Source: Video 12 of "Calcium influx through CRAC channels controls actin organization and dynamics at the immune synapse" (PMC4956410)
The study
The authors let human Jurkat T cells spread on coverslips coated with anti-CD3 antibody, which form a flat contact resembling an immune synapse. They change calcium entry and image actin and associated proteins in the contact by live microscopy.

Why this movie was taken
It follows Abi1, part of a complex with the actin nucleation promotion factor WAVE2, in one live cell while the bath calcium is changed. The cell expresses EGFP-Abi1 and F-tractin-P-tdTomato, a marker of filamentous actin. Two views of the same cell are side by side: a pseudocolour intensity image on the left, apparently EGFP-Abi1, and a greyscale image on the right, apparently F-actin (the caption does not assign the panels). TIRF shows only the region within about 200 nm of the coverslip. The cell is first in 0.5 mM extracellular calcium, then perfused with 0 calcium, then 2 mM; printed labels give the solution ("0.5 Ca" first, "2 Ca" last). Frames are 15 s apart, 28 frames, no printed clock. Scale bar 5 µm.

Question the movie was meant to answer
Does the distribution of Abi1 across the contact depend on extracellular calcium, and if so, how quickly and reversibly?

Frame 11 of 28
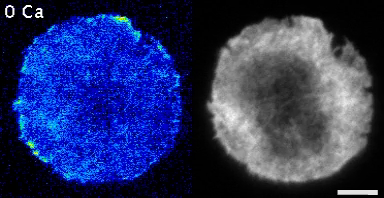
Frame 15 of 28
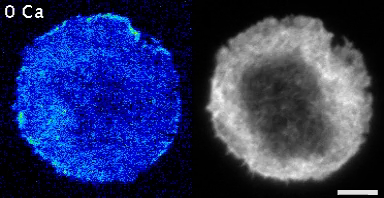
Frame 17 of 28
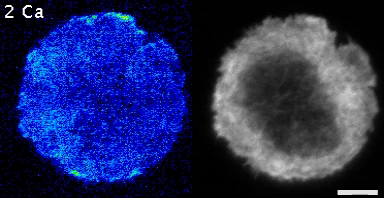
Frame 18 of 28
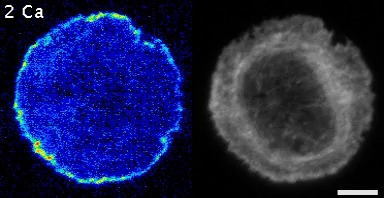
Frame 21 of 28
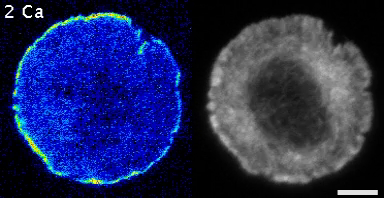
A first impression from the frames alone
Calcium return first lowers F-actin and clears remaining Abi1 arcs, then the rim rebuilds: a two-step response. Frames show the F-actin ring dimming in frame 17, while the lower-left Abi1 arc of frame 16 disappears and interior Abi1 stays high. In frame 18 F-actin dims further, the interior Abi1 pool falls and the rim returns. Inference: calcium may first trigger filament disassembly or depolymerise the low-calcium network, and this may permit WAVE2 to return to the edge, rather than calcium recruiting WAVE2 directly. The order rests on one frame, and arcs in 0 calcium often vanish within one frame anyway.

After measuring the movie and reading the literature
Calcium return thins actin before Abi1 returns
In the one T cell filmed with both labels, one frame taken as calcium was restored shows the actin network already half-way thinned while the edge protein Abi1 has barely begun to return; whether thinning lets Abi1 return was not tested.

The causal idea, that calcium must dismantle actin before Abi1 can return, needs a block of disassembly, a calcium readout in the same cell and fast simultaneous imaging. None exists here, so cause is untested.

What is seen is an order, in one cell and one frame. When calcium is returned, frame 17 shows F-actin 50 +/- 4% through its fall and the Abi1 rim-to-interior ratio 7 +/- 3% through its rise. Interior Abi1 is still high and drops only at frame 18. F-actin dims in 35 of 36 ring sectors. Fine detail, contact area and interior Abi1 are unchanged, which speaks against defocus or lifting.

The other half of the observation fails. The lower-left Abi1 arc weakens within the ordinary turnover of arcs in zero calcium, while the top arc brightens and the rim mean rises slightly.

Other movies can test only F-actin. In 2 of 2 (Videos 6 and 9, 5-s sampling) F-actin begins to fall about 10-20 s before the contact spreads again. Spreading is only a proxy for WAVE2, and Video 6 has softer frames just after the switch and a brief F-actin rise first. The paper's plots fit: F-actin falls within about 5 s of calcium rising in one cell (Fig 5B), while the mean Abi1 ratio of 8 cells is still near its minimum 15 s after the switch (Fig 7H). These are different cells and calcium levels.

Three things count against a firm order. On calcium removal F-actin does not lead. The colours were taken with separate filter sets on one camera, and an offset of about 2.6-5 s could make this frame look ordered. The 8-cell mean is slower than this cell, so delivery times vary.

The best explanation is two calcium outputs with different lags or thresholds: quick filament loss, then Abi1 relocation. The paper proposes both as separate actions (model in Fig 8) but, in the text read, does not compare their timing. Permission by actin loss stays possible, since polymerising actin strips WAVE from membranes, but a parallel delay predicts the same frames. The reverse cause is disfavoured, because interior Abi1 had not moved.

The nearest relative outside the source is calcium-mediated actin reset, where cortical actin is lost before protrusion in other cells. What is new is only the relative timing of Abi1 in one cell.

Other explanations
1) Sequential channel capture: GFP and tdTomato used separate filter sets on one camera; order and gap not stated. With one shared exponential of 5-12 s, Abi1 imaged about 2.6-5 s before F-actin would give these numbers. Not excluded; Fig 7H and the F-actin-only movies argue it is not everything. 18%.
2) Same calcium rise, different dose dependence: F-tractin falls with calcium with r2 0.83 in 26 cells (Fig 5C); Abi1 could need more calcium. Not separable from a delay; part of the parallel reading.
3) F-actin loss permits Abi1 return (first reader): order fits, but so does a parallel delay. For: polymerising actin strips WAVE from membrane (stated in PMC8185649); Fig 8 has monomers from depolymerisation feeding edge growth. Against: removing F-actin in HL60 cells gives WAVE rings, not a continuous rim, and removal here shows no actin lead. Untested. 10%.
4) Reverse, Abi1 relocation causes F-actin loss: disfavoured, interior Abi1 unchanged at frame 17. 5%.
5) Focus, lifting or flow artefact in the main movie: detail, area and interior Abi1 unchanged and the drop continues; the authors saw no velocity or half-life change with same-calcium perfusion. 5%.
6) Calcium clears residual Abi1 arcs: rejected, within ordinary arc turnover.

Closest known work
Nearest: PMC4956410 (source, opened). Same: both calcium effects, F-actin loss and Abi1 return, plotted in separate figures. Left as new: only their relative order in one cell, one frame.
PMC5140269 (CaAR, passages opened): calcium influx disassembles cortical actin within seconds, reversed within minutes, with protrusions starting at the end of the reset in MCF-7 cells and podocytes. Same disassemble-then-protrude order; differs in INF2-driven ER actin, cell types, no Abi1 shown in passages returned.
PMC8185649 (passages opened): polymerising actin strips WAVE from membrane (citing Weiner 2007, Millius 2012); WAVE rings after latrunculin; HL60 cells, no calcium switch in passages read.
PMC11974816 (passages opened): TRPV4 calcium promotes lamellipodia, but TRPV4 inhibition leaves Abi1 recruitment unaffected; fibroblasts.
PMC7171199 (passages opened): ORAI1 with WAVE partners at the edge under RAC1; no timing of actin loss.
PMC3503311 (calcium pulses and lamellipodial retraction): tried, not in the open collection.

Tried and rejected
Clearance of Abi1 arcs at frame 17: tested against arc turnover in 0 Ca, rejected. Defocus, lifting, repeated frames in the main movie: not supported. Fixed-threshold area showed apparent shrinkage at re-addition; a relative threshold removed it at frames 17-18, so no retraction phase is claimed. Shared-kinetics model: a pure acquisition offset needs about 2.6-5 s and is not excluded. Removal as a contrast: went against a general F-actin lead. First Video 9 measurement failed, scale bar not detected; redone. Searches for WAVE2/Abi1 timing against calcium-driven actin loss in T cells returned only the source as a direct match. Not possible here: jasplakinolide test, calcium readout, faster Abi1 imaging.

